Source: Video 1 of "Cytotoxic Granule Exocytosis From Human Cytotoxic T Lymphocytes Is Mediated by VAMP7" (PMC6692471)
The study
The authors use primary human CD8+ cytotoxic T lymphocytes (CTLs) from blood donors to ask which vesicle SNARE proteins (VAMPs) act when cytotoxic granules fuse with the plasma membrane at the immunological synapse, the contact with a target cell.

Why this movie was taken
It is part of a first functional screen with tetanus toxin light chain (TeNT), a protease that cleaves VAMP1, VAMP2 and VAMP3 but not VAMP4, VAMP7 or VAMP8. Bead-stimulated CTLs were co-transfected with granzyme B-mCherry, which marks cytotoxic granules, and either GFP alone (left, "ctrl") or TeNT-GFP (right, "TeNt"). The grey signal is presumably granzyme B-mCherry. Live cells sit on an anti-CD3-coated coverslip, which stands in for the target cell, and are filmed by TIRF microscopy, which shows only what is close to the coverslip. The authors count a sudden drop in a granule's fluorescence within 300 ms as fusion. Usual acquisition 10 Hz; the printed clock runs 00:00 to 00:49, read as min:s. Scale bar 5 µm according to the legend.

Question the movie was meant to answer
Does expressing tetanus toxin alter cytotoxic granule fusion at the contact site, compared with GFP alone?

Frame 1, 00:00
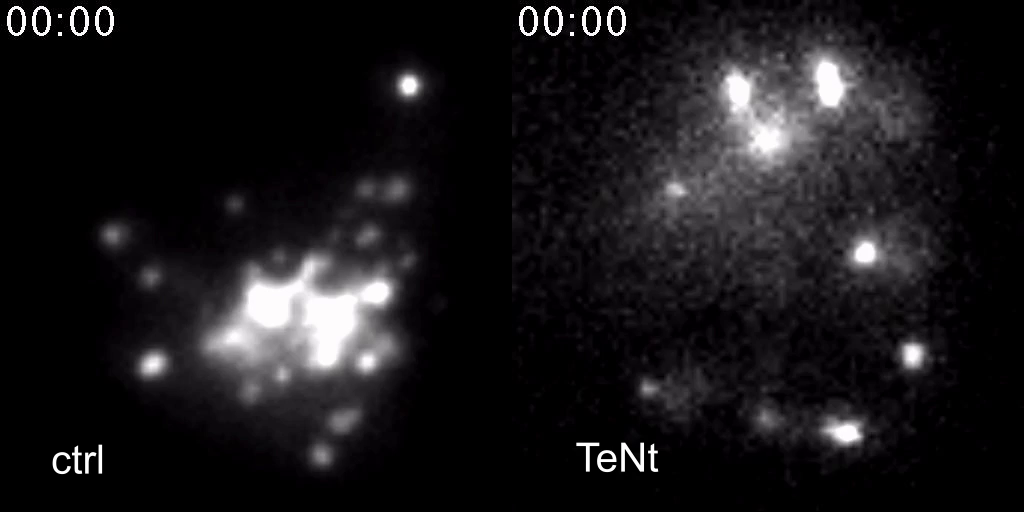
Both T cells have already brought cytotoxic granules to the contact with the anti-CD3 surface, so the last step, fusion, can now be tested. In CTLs generally, T-cell receptor engagement raises calcium and draws the centrosome to the synapse. Granules arrive along microtubules, are tethered and primed by Rab27a and Munc13-4, and fuse when a granule VAMP zips up with plasma-membrane partners such as syntaxin-11 and SNAP-23. Granzyme B and perforin then escape into the cleft, so a fusing granule should lose its granzyme B-mCherry abruptly.

The control cell holds a dense central group of granules, too crowded to resolve individually, with separate granules around it. The TeNT cell has roughly ten spots, mostly scattered toward the edges of its footprint, over a diffuse haze that may be deeper granules or dispersed reporter, made visible by stronger contrast scaling. Granules therefore still reach the membrane zone with toxin expressed, but being within TIRF range does not prove they are docked or primed.

The difference in number and layout could reflect cell-to-cell variation, time since contact or reporter level as easily as toxin. If VAMP1, 2 or 3 is needed, directly or in an earlier trafficking step, TeNT should make sudden losses rarer; if VAMP4, 7 or 8 suffices, they should continue.

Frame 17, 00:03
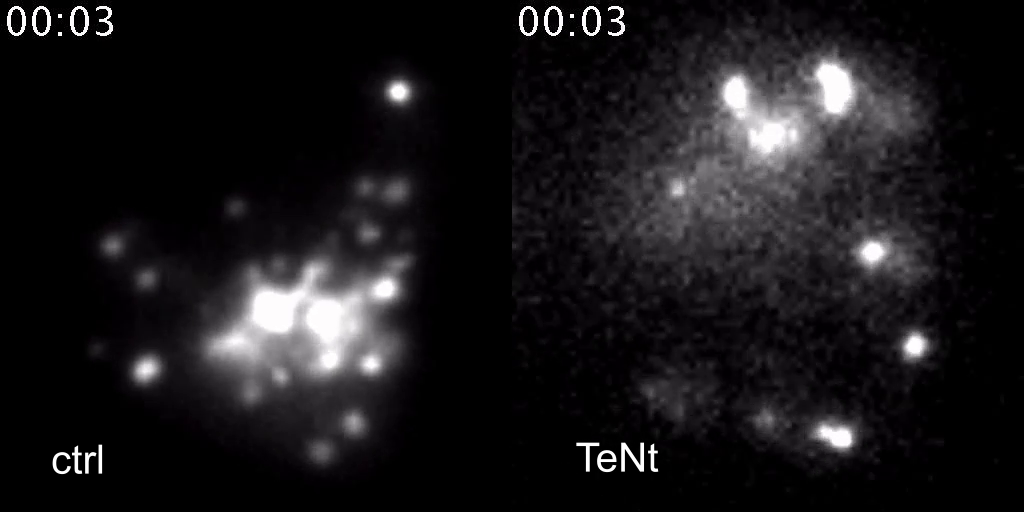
Granules in both cells are moving along the contact membrane, but none clearly fuses in these three seconds. In the control cell, the outlying granules shift by about a granule width or less at a time and stay bright; one below the central group drifts one way for two seconds and then turns back. Part of the central group separates into more distinct granules, probably through local rearrangement. Such short steps suit granules that are tethered or held by cortical actin and microtubules.

In the TeNT cell, a faint granule appears beside a dim neighbour, moves away over one to two seconds, fades almost from view on the way, brightens again and is then lost around 00:03. That last loss is quick, but because the granule had just faded and returned, it more probably bobbed out of the TIRF zone than released its cargo. Some transport therefore apparently continues with toxin present. A small spot near the opposite edge also dims, but over more than a second, which suggests withdrawal rather than sudden granzyme B release. The bright granules persist, and one at that edge now looks like a pair. With no clear loss in the control either, the interval says nothing yet about a toxin effect.

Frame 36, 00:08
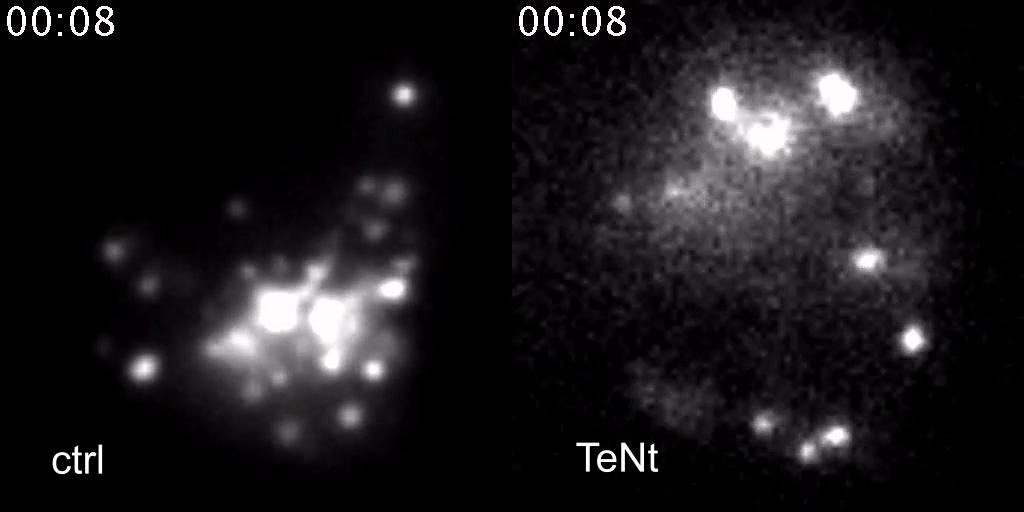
Granules in both cells keep moving along or toward the contact, and I still see no abrupt loss that would qualify as fusion. In the control cell, the granule below the central group that had just turned back keeps going sideways by more than its own width until about 00:06, then stays put for the last two seconds while remaining visible. Most of its neighbours barely shift, so this is movement of a single granule rather than drift of the whole cell. Its stop may mean that it has been tethered or docked: in other human CTLs, granules in the TIRF zone alternate bouts of movement with periods of very low mobility (PMC4546685). The central group remains too crowded to rule out a fusion inside it.

In the TeNT cell, the edge pair separates into two granules, supporting the earlier reading that two were touching. A dim neighbour slowly becomes much brighter, probably by moving closer to the membrane. It is a different granule from the spot that faded earlier, which lay farther along the edge and has not come back. Near the haze, a faint granule comes and goes while another blurs, again without a clear step. Toxin therefore has not stopped granule mobility here, but its effect on fusion remains untested.

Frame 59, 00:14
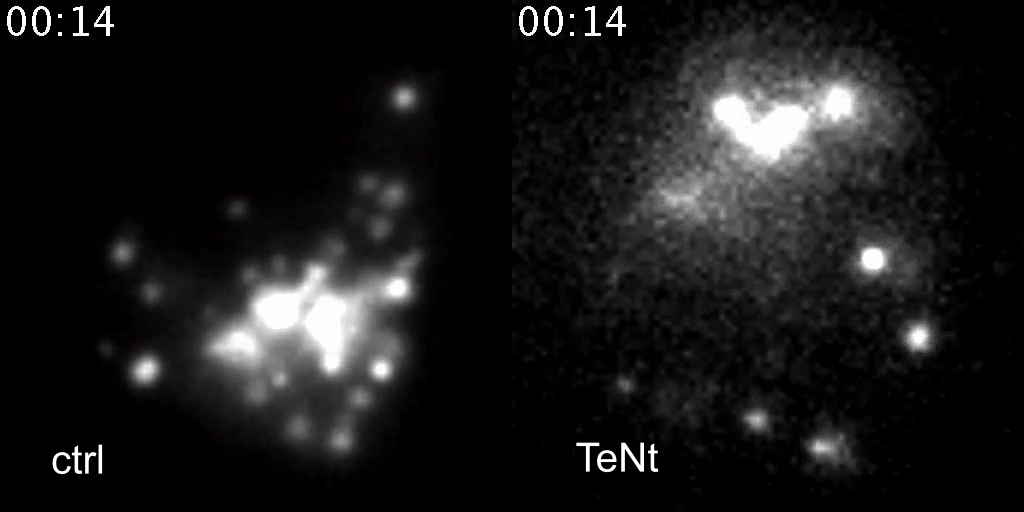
The control cell delivers a new granule to the membrane. Below the central group a spot emerges from nothing as a faint blur around 00:11 and is sharp and bright by 00:12, then drifts slightly toward the cell interior and stays. Going from blurred to sharp within about a second is what a granule descending into the evanescent field would do. The granule beside it dims and lengthens as the spot appears, so part of the signal could come from two overlapping granules parting, but the newcomer gains far more than its neighbour loses. No control granule disappears abruptly.

In the TeNT cell, the brightest spot at one edge proves to be more than one granule: within about two seconds a granule separates from it, crosses the gap and joins the neighbouring cluster, leaving a smaller spot behind. That looks like transport along the cytoskeleton, and it explains the spot's dimming without release.

The nearest thing to a release candidate is the opposite-edge pair, which dims and blurs into one smeared spot. The change spreads over about two seconds, from 00:12 to 00:14, and signal remains, so the granules probably converged and lifted away from the membrane. Toxin thus spares lateral transport here, but the control still offers no clear fusion for comparison.

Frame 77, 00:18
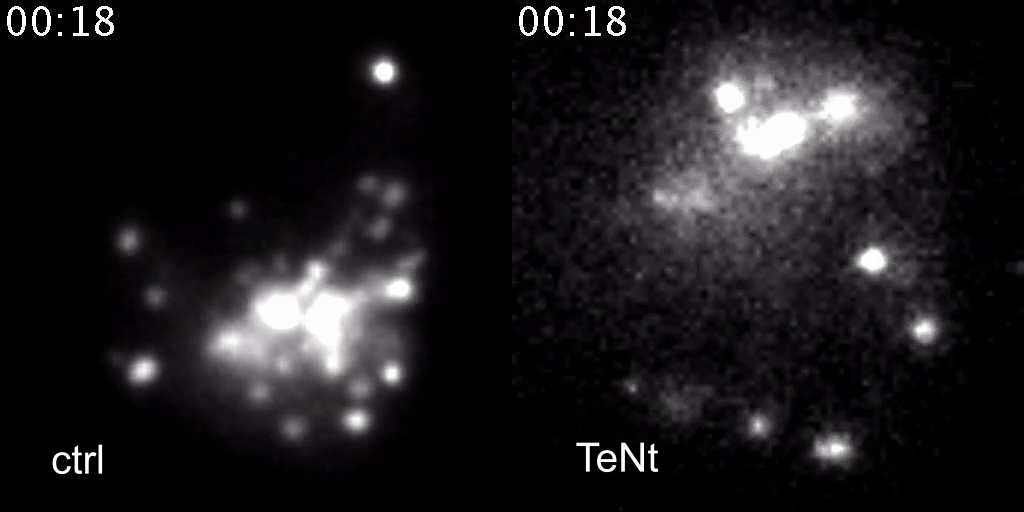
Granules in both cells are now moving toward the membrane as well as along it, and again none disappears abruptly. In the control cell, the most isolated granule travels steadily by about its own width, then becomes much brighter and sharper around 00:16 to 00:17 and stays so. A granule below the central group brightens similarly near 00:18 while shifting. Because mCherry is largely insensitive to pH, these gains probably mean deeper entry into the evanescent field, perhaps the approach that precedes docking, rather than granule neutralization or release.

In the TeNT cell, the edge pair that smeared earlier regains brightness and again looks like two granules, which argues against the release candidate in my last note. A granule also separates from the bright cluster near the opposite edge. Within the haze, a spot sharpens and then fades over a second or more, suggesting a brief approach and withdrawal. Transport toward and along the contact therefore persists with toxin, while fusion still cannot be compared.

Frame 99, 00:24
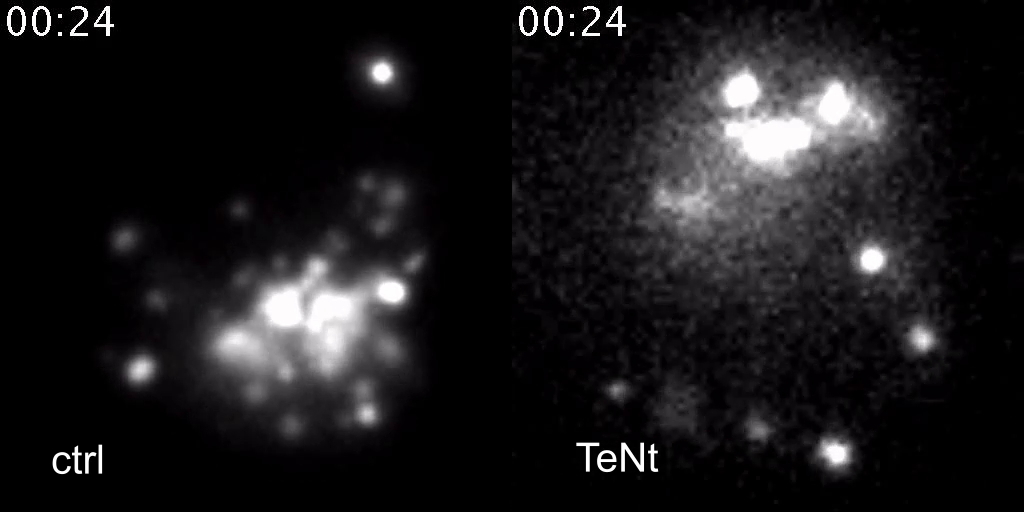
A control granule leaves the TIRF zone, but too slowly to count as fusion. Beside the lower edge of the central group, a granule that was sharp and bright at 00:18 fades step by step from 00:19 to 00:21, taking about two seconds, and leaves only a weak, diffuse patch. Its neighbours stay visible, so the cell did not simply lift off. In other human CTLs, fusion is told from retreat by loss within a single frame together with a brief cloud of released granzyme B, whereas retreat dims a granule over several frames (PMC4546685). By that measure and the authors' 300 ms rule, this granule probably moved back from the membrane. Below it, the granule that brightened at 00:18 moves up against a dimmer one, and the two stay together as a pair.

In the TeNT cell, the bright cluster keeps rearranging, and the opposite-edge pair draws together into one round spot, probably by overlap. A granule beside it fades and blurs over several seconds but remains detectable, while a faint outer granule shifts and brightens. Granules in both cells are thus still approaching and withdrawing, and neither cell has yet given a clear fusion.

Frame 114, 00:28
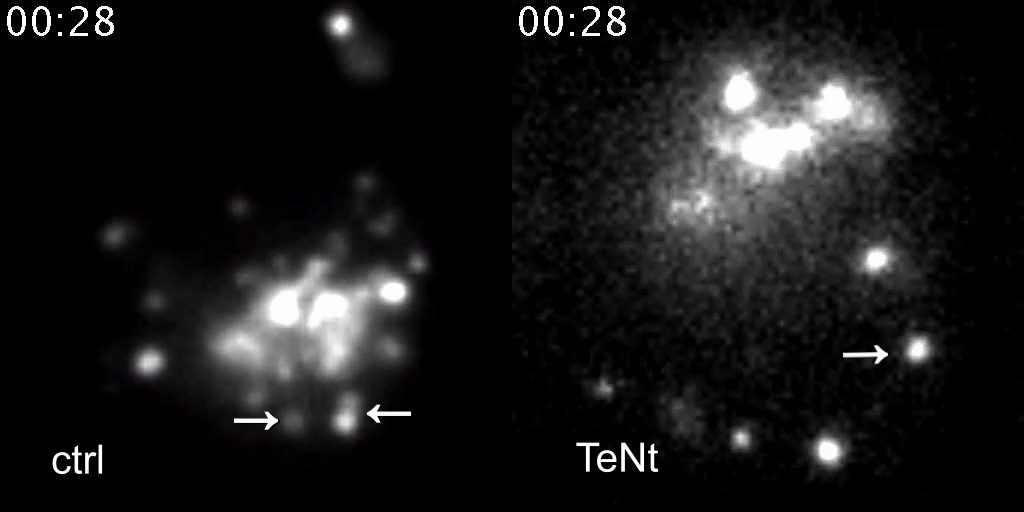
The control cell loses one granule from the small dim group above the central mass, but more gradually than a fusion should. It weakens and shifts from about 00:25 and is gone just after 00:26, a decline of about three quarters of a second, while its two neighbours stay visible. The last part of the fall is quick, so release after a slow lift cannot be excluded, but retreat from the TIRF zone fits at least as well. The isolated outer granule travels outward by more than its own width between 00:25 and 00:28 and leaves a dim, blurred patch behind, probably a deeper granule it had overlapped.

In the TeNT cell, a dim granule near the lower edge sharpens and brightens as it shifts, indicating approach to the membrane. A small outer granule flickers in brightness but never disappears, as expected of a granule bobbing slightly in the evanescent field.

The authors' arrows now mark two control granules and one TeNT granule, presumably ones to watch for fusion. The brighter marked control granule is one that reached the membrane around 00:11. All three are still present, so toxin may yet permit some fusion.

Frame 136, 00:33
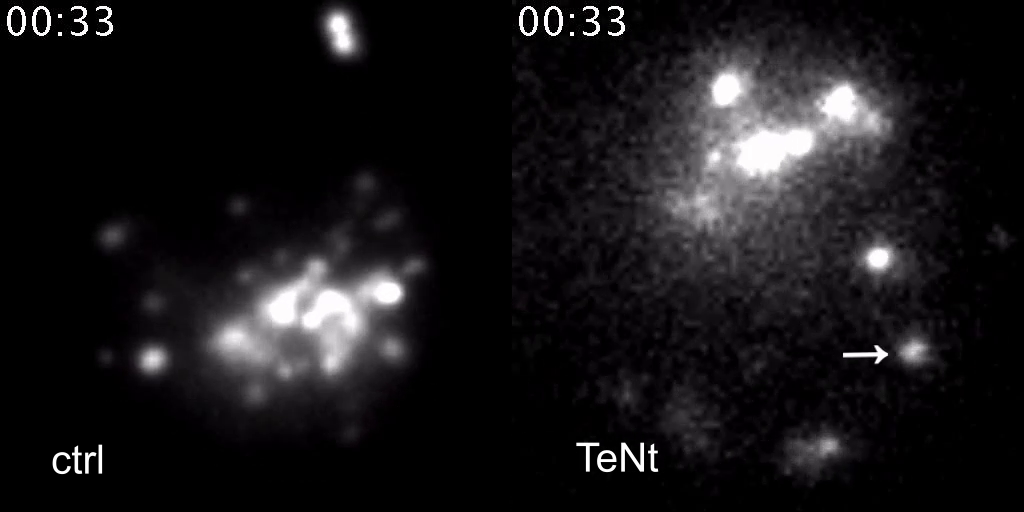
The control cell now gives its first clear granule fusions: both marked granules vanish abruptly while nearby granules persist. The dim one weakens slightly and then loses nearly all its remaining signal within about a quarter of a second, between 00:30 and 00:31. The brighter one holds steady and disappears equally fast between 00:32 and 00:33, leaving only its faint companion. Losses this quick satisfy the 300 ms rule and fit granzyme B-mCherry escaping through a fusion pore better than retreat. Both granules had waited near the membrane first. The bright one had been there about 21 s, and the dim one, in view from the start, had kept roughly the same place for about 24 s. In other human CTLs, fusing granules dwell there for 28.5 s on average (PMC4546685), so arrival is followed by slower docking and priming. The blurred granule beside the isolated one meanwhile sharpens and closes in, so a deeper granule has approached the membrane.

In the TeNT cell, the marked granule dims slowly but persists. Several granules along the nearby edge also fade or blur. The quickest takes about a second around 00:29, so local membrane lift-off or granule retreat explains it better than fusion. Only the control has released a granule so far, but one cell of each kind cannot show an effect.

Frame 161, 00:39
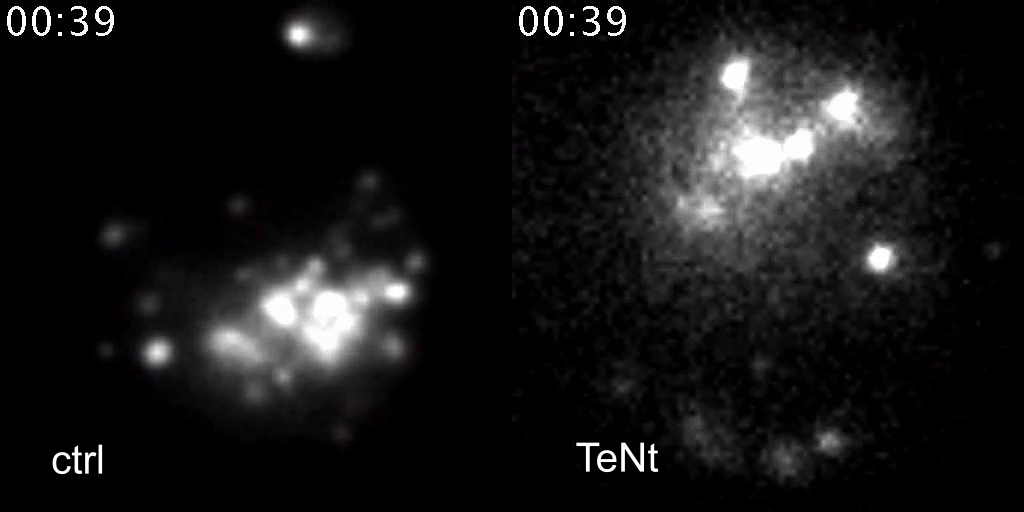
The TeNT cell now fuses a granule. The marked one dims and blurs slowly until 00:34, then loses nearly all its signal within about a quarter of a second and does not return through 00:39, while the bright granule nearest it stays unchanged. As it goes, a faint haze spreads around its position and clears in about half a second. Such a brief cloud is what released granzyme B would make in the narrow cleft; in other human CTLs it distinguishes fusion from retreat (PMC4546685). The loss also satisfies the 300 ms rule, and the arrow's removal soon afterward suggests the authors scored it. The granule had been in view since the start, about 34 s. Toxin therefore did not abolish fusion in this cell. A resistant VAMP (4, 7 or 8) could have driven it, though incomplete VAMP1–3 cleavage would allow it too.

In the control cell, the two outer granules swing around each other, and the one that had led dims over about a second from 00:34 while its newly arrived partner stays bright and moves on. A blurred patch persists and briefly brightens near 00:37, favouring retreat from the membrane over full release. The central granules pack more closely, without a clear loss.

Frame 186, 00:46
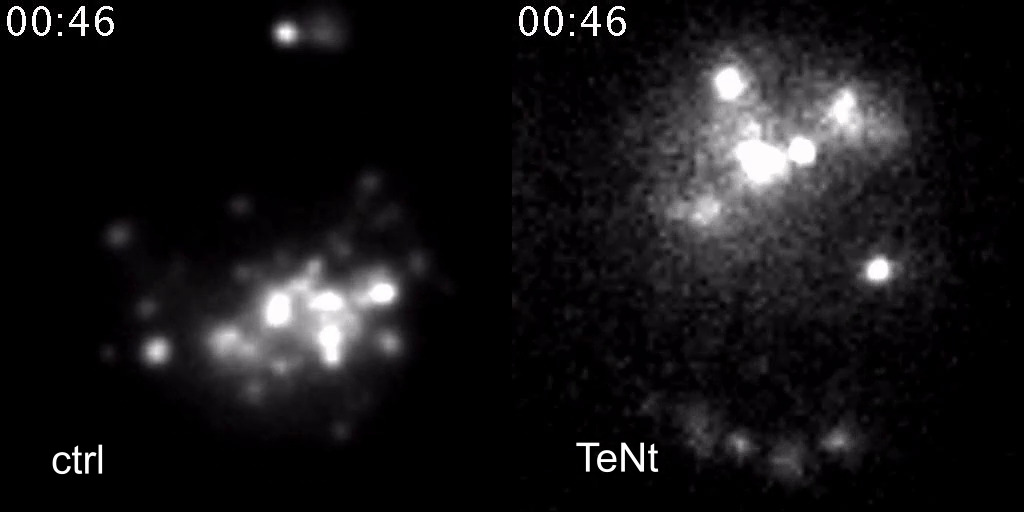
Granules in both cells keep moving along and toward or away from the contact, and I see no selective, complete loss that would count as a new fusion. In the control cell, the largest central clump resolves over about five seconds into an upper and a lower group with less signal between them. Well-separated bright granules hold their brightness, so bleaching alone is unlikely to explain this; granules probably spread or withdrew, although a fusion hidden in the clump cannot be excluded. The outer pair separates slightly as the brighter granule moves on sideways along the cell edge, showing that the blurred patch is a second, deeper granule.

In the TeNT cell, a granule emerges along the dim edge around 00:40–00:41 and stays, so delivery to the membrane continues with toxin. Its neighbour dims at 00:42 and recovers by 00:44, again reversible axial movement. The bright granule at the opposite edge loses signal from 00:42 to 00:44, but an irregular remnant persists, suggesting retreat or separation of overlapping granules more than full release. The possible difference in fusion frequency remains unresolved.

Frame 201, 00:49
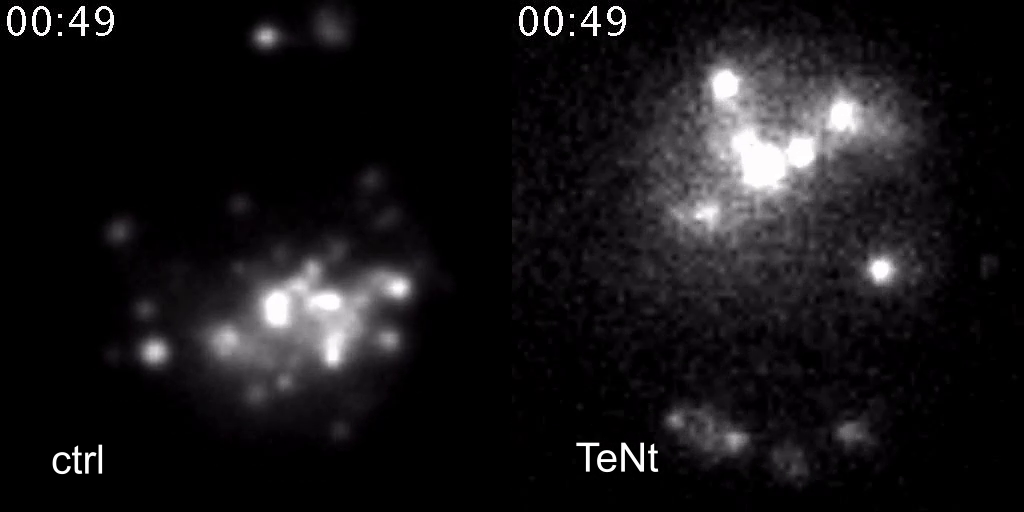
Granules in both cells keep shuttling at the contact to the end, with no further selective, complete loss. In the control cell, the brighter granule of the outer pair moves away from its deeper partner and dims, and one at the edge of the central group also shifts and dims slightly. Both remain visible, so this is transport, not release.

In the TeNT cell, a granule beside the largest cluster brightens against it, probably by moving closer to the membrane. A spot in the haze blurs around 00:48 and sharpens again by 00:49, and a small granule appears at the dim edge near 00:47, so approach and withdrawal continue with toxin.

Across the movie, both cells abruptly lost granules the authors had marked, two in the control and one with TeNT, and with toxin a brief cloud accompanied the loss. That fits a toxin-resistant VAMP (4, 7 or 8) supporting fusion, but residual VAMP1–3 remains possible. One cell each cannot show whether toxin changes fusion frequency.

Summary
CTLs kill by bringing cytotoxic granules to the synapse and fusing them with the plasma membrane, which releases granzyme B. Both cells had granules in the TIRF zone at 00:00, mostly in a dense central group in the control and scattered in the TeNT cell. Throughout, granules moved along the contact in bouts, probably by cytoskeletal transport or loose tethering, and brightened or dimmed reversibly as they approached or left the membrane. A control granule arrived around 00:11.

Three granules, all marked by the authors, were lost within about a quarter of a second while neighbours persisted: two in the control (00:30–00:31 and 00:32–00:33) and one in the TeNT cell (00:34). A haze spread around the TeNT granule for about half a second as it vanished, as expected of released granzyme B. All three had been near the membrane for 20 s or more. Two unmarked control granules went more slowly, over about 2 s (00:19–00:21) and 0.7 s (00:25–00:26), so retreat is likelier, least surely for the second. Many granules stayed without fusing. From 00:39 to 00:49 neither cell showed another clear loss, although the control's central group thinned and the TeNT cell kept delivering granules to its edge.

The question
The movie answers partly. An abrupt, cloud-like release with TeNT (00:34) shows that toxin expression does not abolish fusion. This fits a toxin-resistant VAMP (4, 7 or 8), although incomplete VAMP1–3 cleavage would also allow it. Granule delivery and lateral transport continue too.

Whether toxin changes fusion frequency is not answered. Two events against one means little, because the control held more granules and each condition is one cell. The losses meet the 300 ms rule at about four frames per second, but only the TeNT one showed a cloud. Fusions inside the control's central group could be missed. The answer needs counts from many cells, with cleavage verified.

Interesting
1. Fusion came long after arrival: the bright marked control granule reached the membrane at about 00:11 and was lost about 21 s later, and the dim one kept its place for about 24 s. This resembles the mean dwell of 28.5 s in other human CTLs (PMC4546685) and suggests slow priming. The dwell is clear; the cause is a guess. Test: image granules with tagged Munc13-4 and ask whether recruitment predicts fusion time, with and without TeNT.

2. Granules along one TeNT edge dim around 00:29–00:33, and granules reappear there by 00:41–00:49. The membrane may lift and re-adhere locally, or granules may be exchanged. Confidence is moderate for shared dimming, low for the cause. Test: add a membrane dye or interference reflection imaging, in control cells too.

3. An isolated control granule moves outward in bouts (00:15–00:18, 00:25–00:28). A deeper granule then joins it at the membrane, and at 00:34 the first dims while the newcomer moves on along the edge. This could be microtubule transport or movement with a protrusion. The exchange is fairly clear; its cause is a guess. Test: image microtubules and membrane together, then add low-dose nocodazole.

